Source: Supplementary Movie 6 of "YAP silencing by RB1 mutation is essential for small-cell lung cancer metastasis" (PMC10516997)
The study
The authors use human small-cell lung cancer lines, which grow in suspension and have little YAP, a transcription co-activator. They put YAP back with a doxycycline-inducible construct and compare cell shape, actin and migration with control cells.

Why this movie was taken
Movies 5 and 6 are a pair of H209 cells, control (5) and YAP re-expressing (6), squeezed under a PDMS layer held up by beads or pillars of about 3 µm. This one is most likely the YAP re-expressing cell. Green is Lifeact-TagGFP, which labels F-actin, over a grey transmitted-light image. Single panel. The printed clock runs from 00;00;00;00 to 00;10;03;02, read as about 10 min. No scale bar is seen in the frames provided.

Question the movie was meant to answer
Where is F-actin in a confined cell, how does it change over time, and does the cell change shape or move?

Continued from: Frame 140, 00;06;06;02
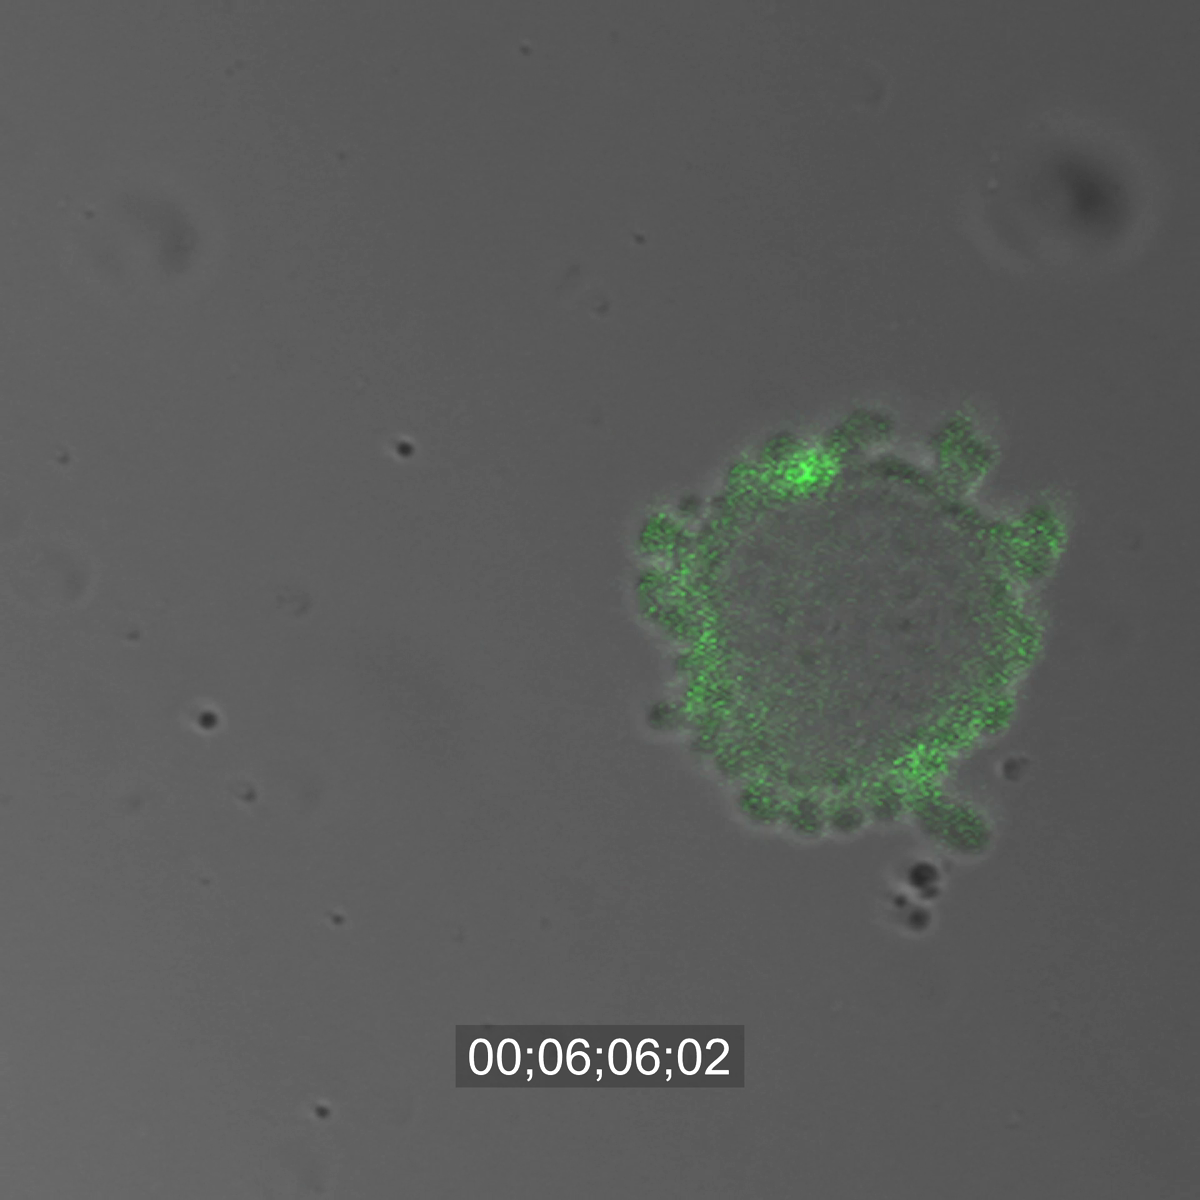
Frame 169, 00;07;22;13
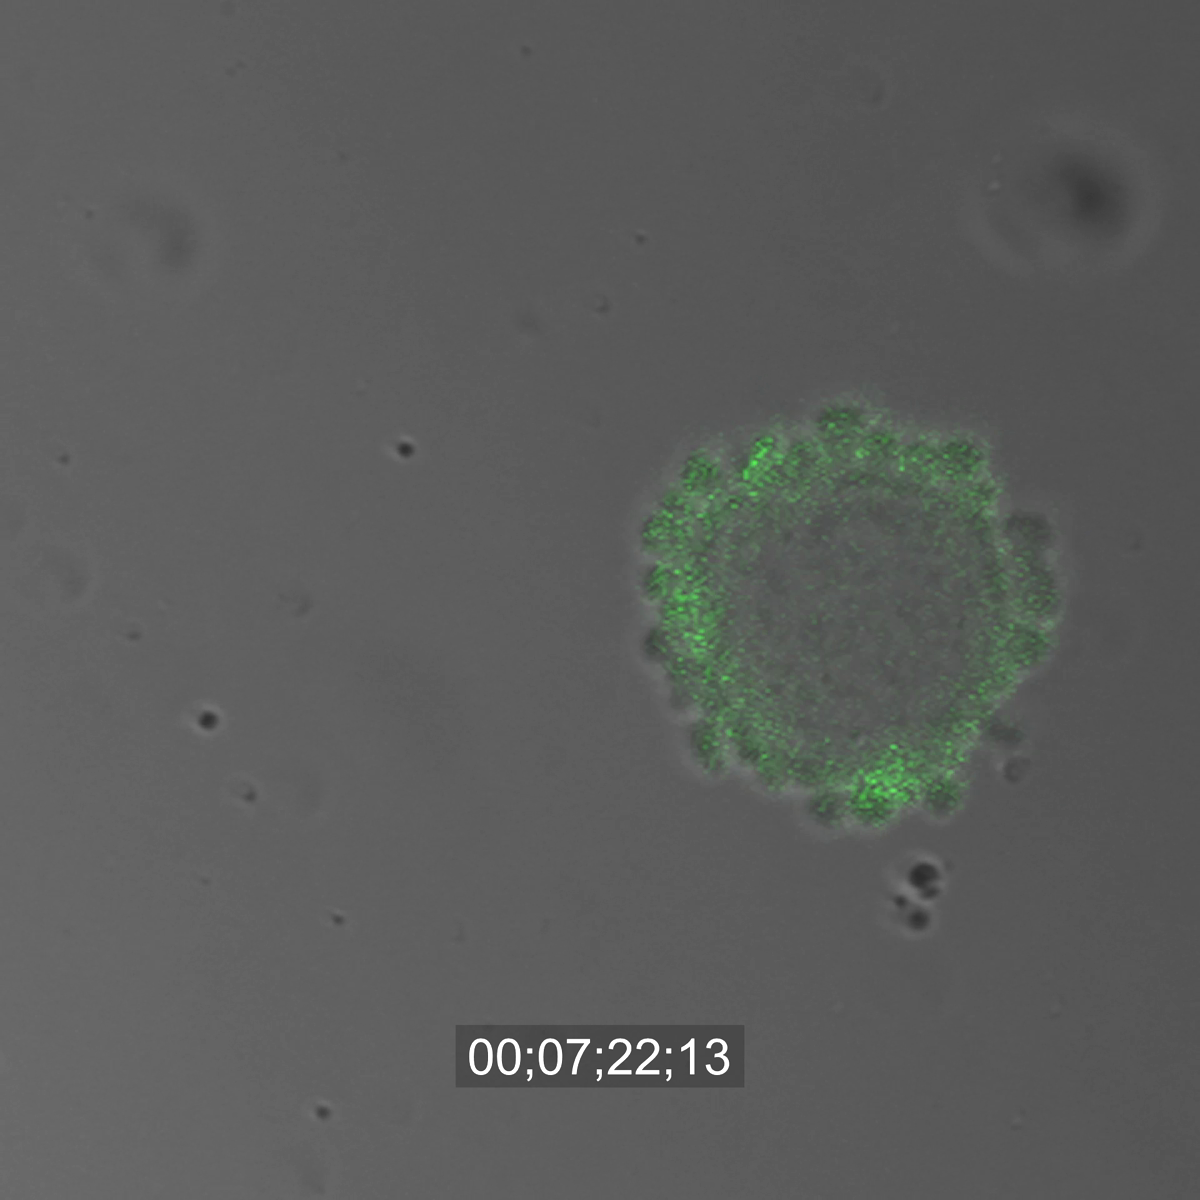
The cell finishes rebuilding cortex in its slow lower right tube and draws it in. By 6:19 the tube has swung round to point straight out from the bottom edge and carries about 70% of the rim's Lifeact over a dense root; by 6:32 it is a shorter, actin-filled stub near the rim's level, and by 6:56 a dense wedge at the cell edge. Filling has taken about 50 s, and the tube has shortened as it filled. This fits retraction keeping pace with cortex assembly, perhaps limited by actin supply through the narrow neck. The resulting patch lasts to 7:22, so F-actin brought in by a retracting bleb need not disperse at once. The small body beside the tube stays behind, so it is not tethered to it.

The left flank forms a new F-actin band by 6:45, inside a row of blebs, so its earlier dismantling was not lasting; the band loosens again by 7:22. Meanwhile the top patch breaks up into separate filled blebs. On the right flank, dim blebs open at 6:32, fill by 6:45, and new dim ones bulge there by 7:22, repeating the cycle. Blebs are now mostly short, and the cell body does not clearly travel.

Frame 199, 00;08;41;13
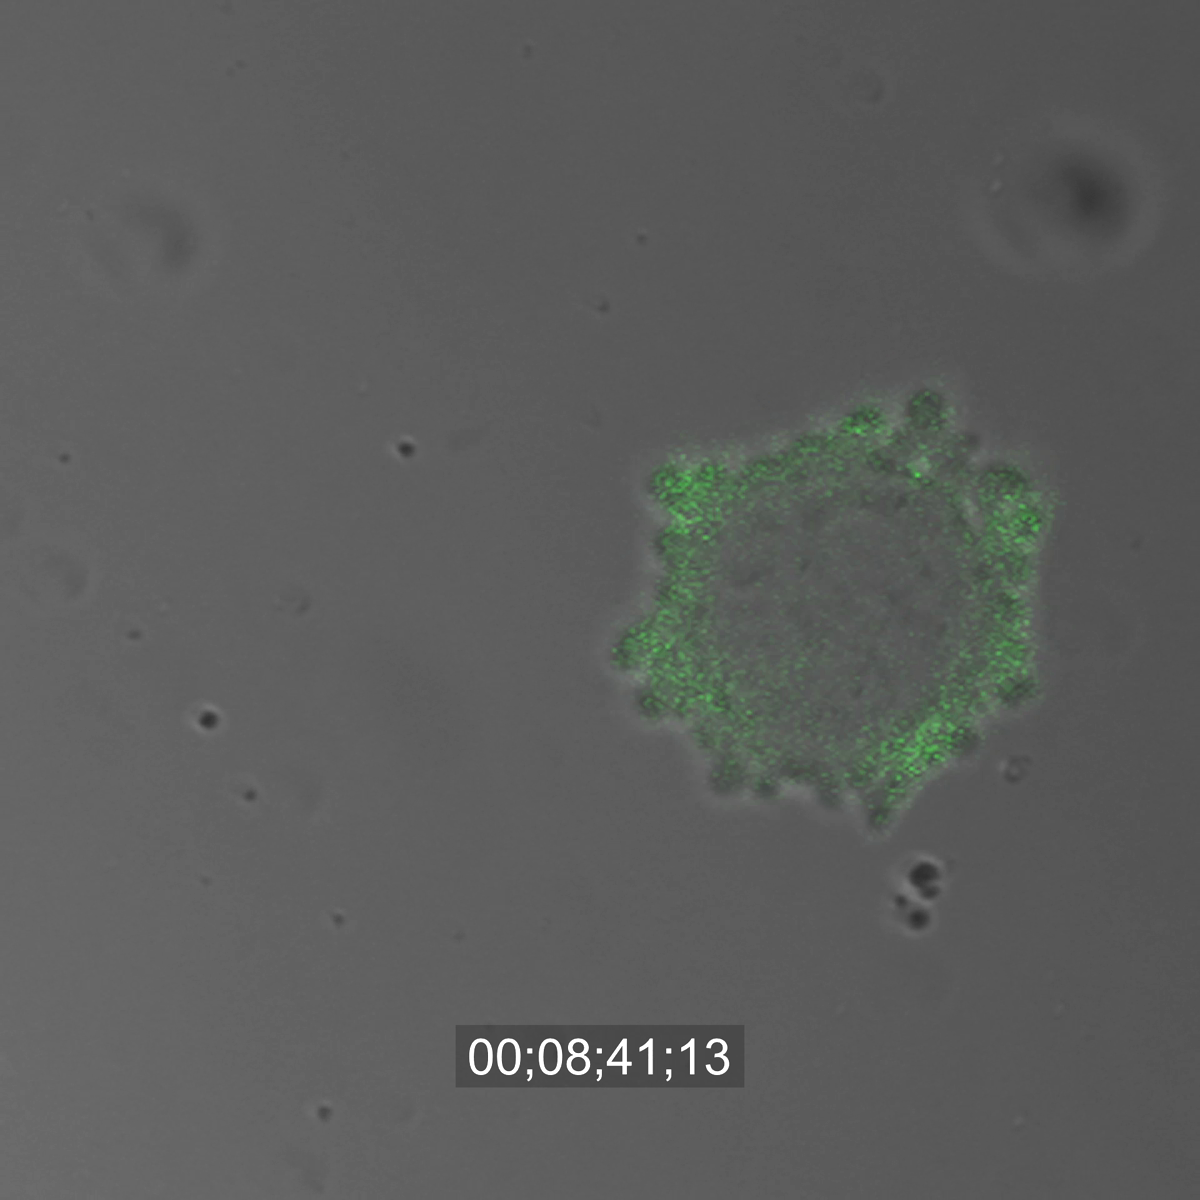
The cell holds one contractile site at its lower right while blebs cycle around the rest of its edge. The F-actin patch left by the slow tube persists and shifts up the flank as small neighbouring blebs are drawn in. By 8:28 it is a narrow, dense band along a straight edge almost free of blebs. This fits local cortical contraction, probably by myosin II, on a cortex still firmly bound to the membrane. By 8:41 the band is broader and less dense, so it may be relaxing or disassembling.

The left F-actin is less durable: a dense patch re-forms by 8:15, then disperses by 8:41. Dim blebs at the upper left corner meanwhile fill and condense into a new patch. On the right, a dim bleb at 8:01 fills into a point by 8:15, then is drawn in as new blebs open above it.

Straight stretches between blebbing corners now make the cell angular, but its body does not clearly travel.

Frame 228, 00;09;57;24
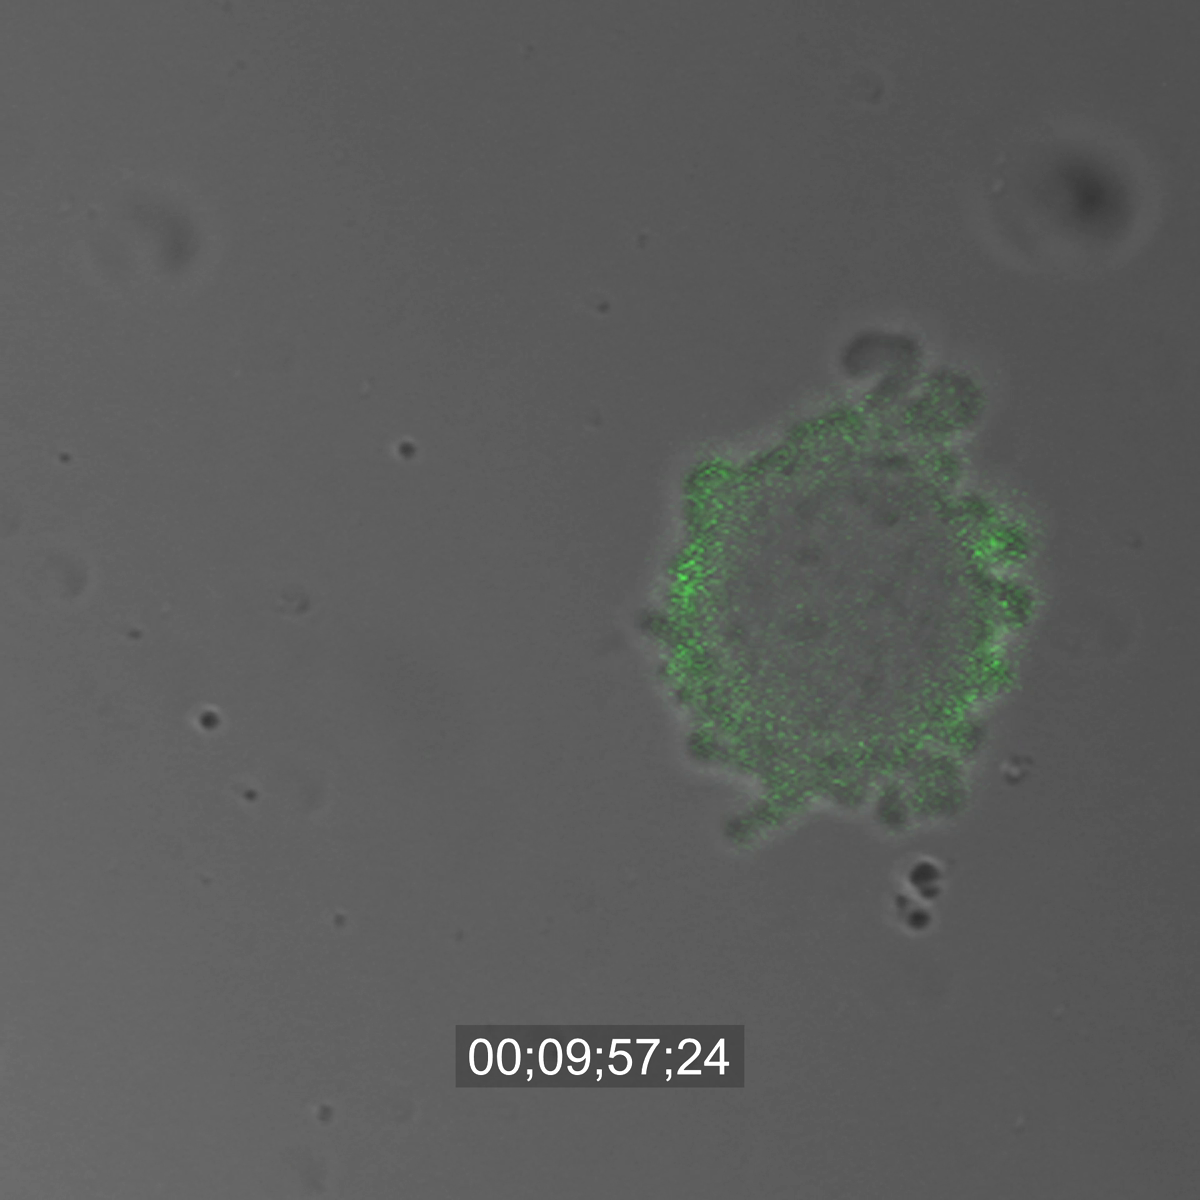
The cell lets its lower right contractile site go and trades its angular outline for a rounder, blebbing edge. My suggestion that this F-actin band was relaxing by 8:41 was premature: it is compact again at 8:54, then lies inside small blebs, spreads toward the bottom by 9:18 and is no longer distinct by 9:31. Bleb opening probably breaks up contracted cortex here too. At the upper left, a Lifeact-poor protrusion emerges directly beyond a dense patch at 9:07, then fills and shortens as the patch fades.

By 9:57 a long, curled, Lifeact-poor tube has burst from the top beside actin-containing lobes, probably through a gap in young cortex. A slender lower left protrusion, dim at 9:44, gains F-actin from its base while its tip stays dim, supporting base-first cortex rebuilding. F-actin bands again line both flanks. The weak left-sided bias that ran through most of the first eight minutes does not return. Over nearly 10 min the cell's actin-poor centre has crept only about an eighth of a cell diameter, so reshaping of the edge has produced almost no migration.

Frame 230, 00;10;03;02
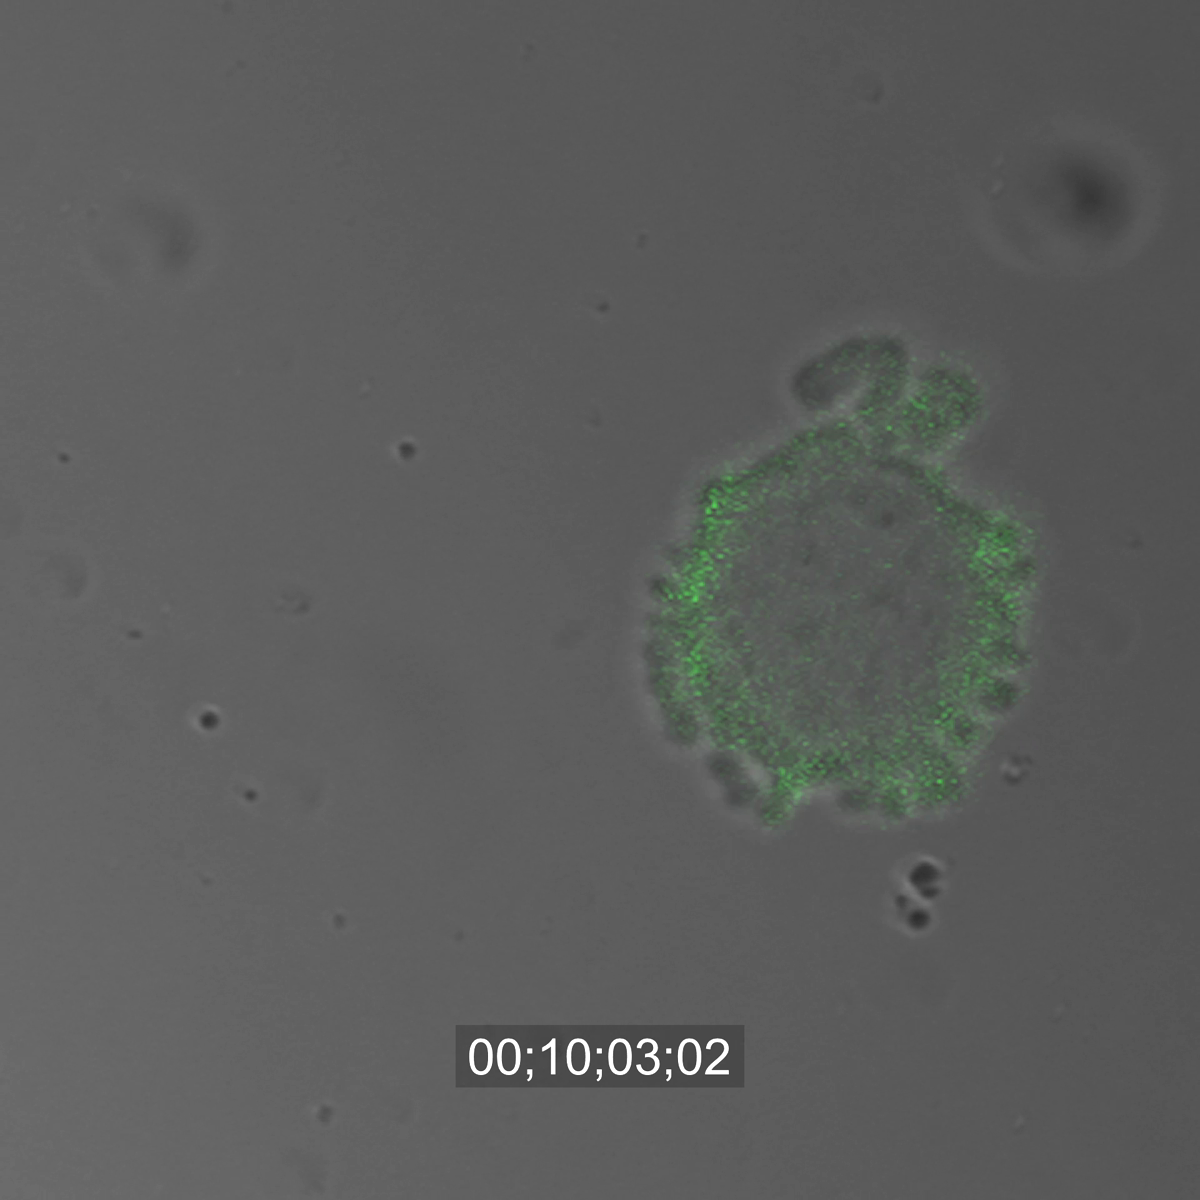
The cell lifts membrane off its left F-actin band along much of the flank. The band stays nearly where it was, while a row of Lifeact-poor blebs now bulges outside it, which fits detachment from intact cortex better than outward bending of the whole edge. The right-flank band becomes more diffuse, with small dim blebs at its margin.

The slender lower left protrusion shortens and gains F-actin to its tip within one image renewal. This completes the base-first rebuilding and probably starts myosin-driven retraction, while a dim bleb opens beside its dense base. The curled top tube instead grows longer and wider. Faint Lifeact now enters its base, but its tip remains poor, so expansion still outpaces cortex assembly, as in the slow lower right tube. Its neighbour rounds into an actin-filled lobe.

The movie ends with the cell still blebbing all around, its body essentially in place. The companion movie, most likely the control, shows the opposite: a smooth cell keeps F-actin in one rear cap and travels several body lengths in the same time. The contrast is what YAP repressing F-actin polarity would produce, but one cell on each side cannot prove it.

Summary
The confined cell repeatedly converts cortical tension and internal pressure into blebs. Membrane separates from F-actin or bulges through weak cortex, actin reassembles inside, and the bleb shortens, probably through myosin II, which is unlabelled. Most rounded blebs regain half or more of the rim's Lifeact within one roughly 10 s image renewal. From 0:00 the cell blebs around its edge; by 1:40 F-actin is densest on the left while a Lifeact-poor tube emerges opposite. A left-flank patch, present by 2:59, lasts until about 5:55, creeping roughly 40° round the rim, and is probably fed by retracting blebs. A long tube at 5:34 fills gradually, to half the rim's Lifeact by 6:06 and nearly all by 6:24, shortening and swinging as it does, and condenses by 6:56. The lower right patch it leaves persists past 8:54 and is indistinct by 9:31. At 10:03 blebs line the left band and a curled tube extends from the top. Overall Lifeact signal halves over the movie, at least partly from bleaching, so late F-actin should be judged only relative to the rim.

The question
F-actin lies mainly in a peripheral cortex, with dense patches and bands, and is sparse over the probable nucleus and in new blebs (0:00, 1:40). It redistributes within about 10 s as blebs fill and retract, while some patches last minutes (2:59–5:55). A weak left-sided bias, strongest near 4:07, runs through most of the first eight minutes and then fades. The cell reshapes its edge continually, but its centre moves only about an eighth of a cell diameter in 10 min, measured against debris. The companion movie, most likely the control, differs sharply: its cell keeps one F-actin cap at the rear, displaced about half a cell radius from the centre (about a tenth here), and travels more than three body diameters. The pair fits the supplement's title for Movie 6, that YAP represses F-actin polarization. It is one cell per condition, with labels inferred, so the effect of YAP needs many matched cells.

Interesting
1. Blebs often open beside or over dense F-actin (2:59, 4:28, 10:03). Contraction may tear membrane from cortex or open neighbouring gaps. The association is fairly sure, the cause less so. Test with faster imaging of membrane, myosin II and ezrin, plus local myosin inhibition.

2. Long tubes rebuild cortex more slowly than rounded blebs. The tube of 5:34 takes about 50 s to approach the rim's Lifeact level, and the tube of 1:40 reaches only about half in 20 s, against 10–20 s for most rounded blebs. Actin supply through a narrow neck, or nucleation, may set this pace. The delay is clear in these two tubes; the cause is uncertain. Test with many tubes, photobleaching of tagged actin, and formin or Arp2/3 inhibition.

3. Blebs appear to bud from blebs (1:00, 1:40), perhaps through gaps in young cortex. Confidence is moderate because images renew slowly and neighbouring blebs can overlap. Subsecond volumetric imaging would separate budding from overlap; stronger membrane–cortex linkage should reduce budding if detachment drives it.

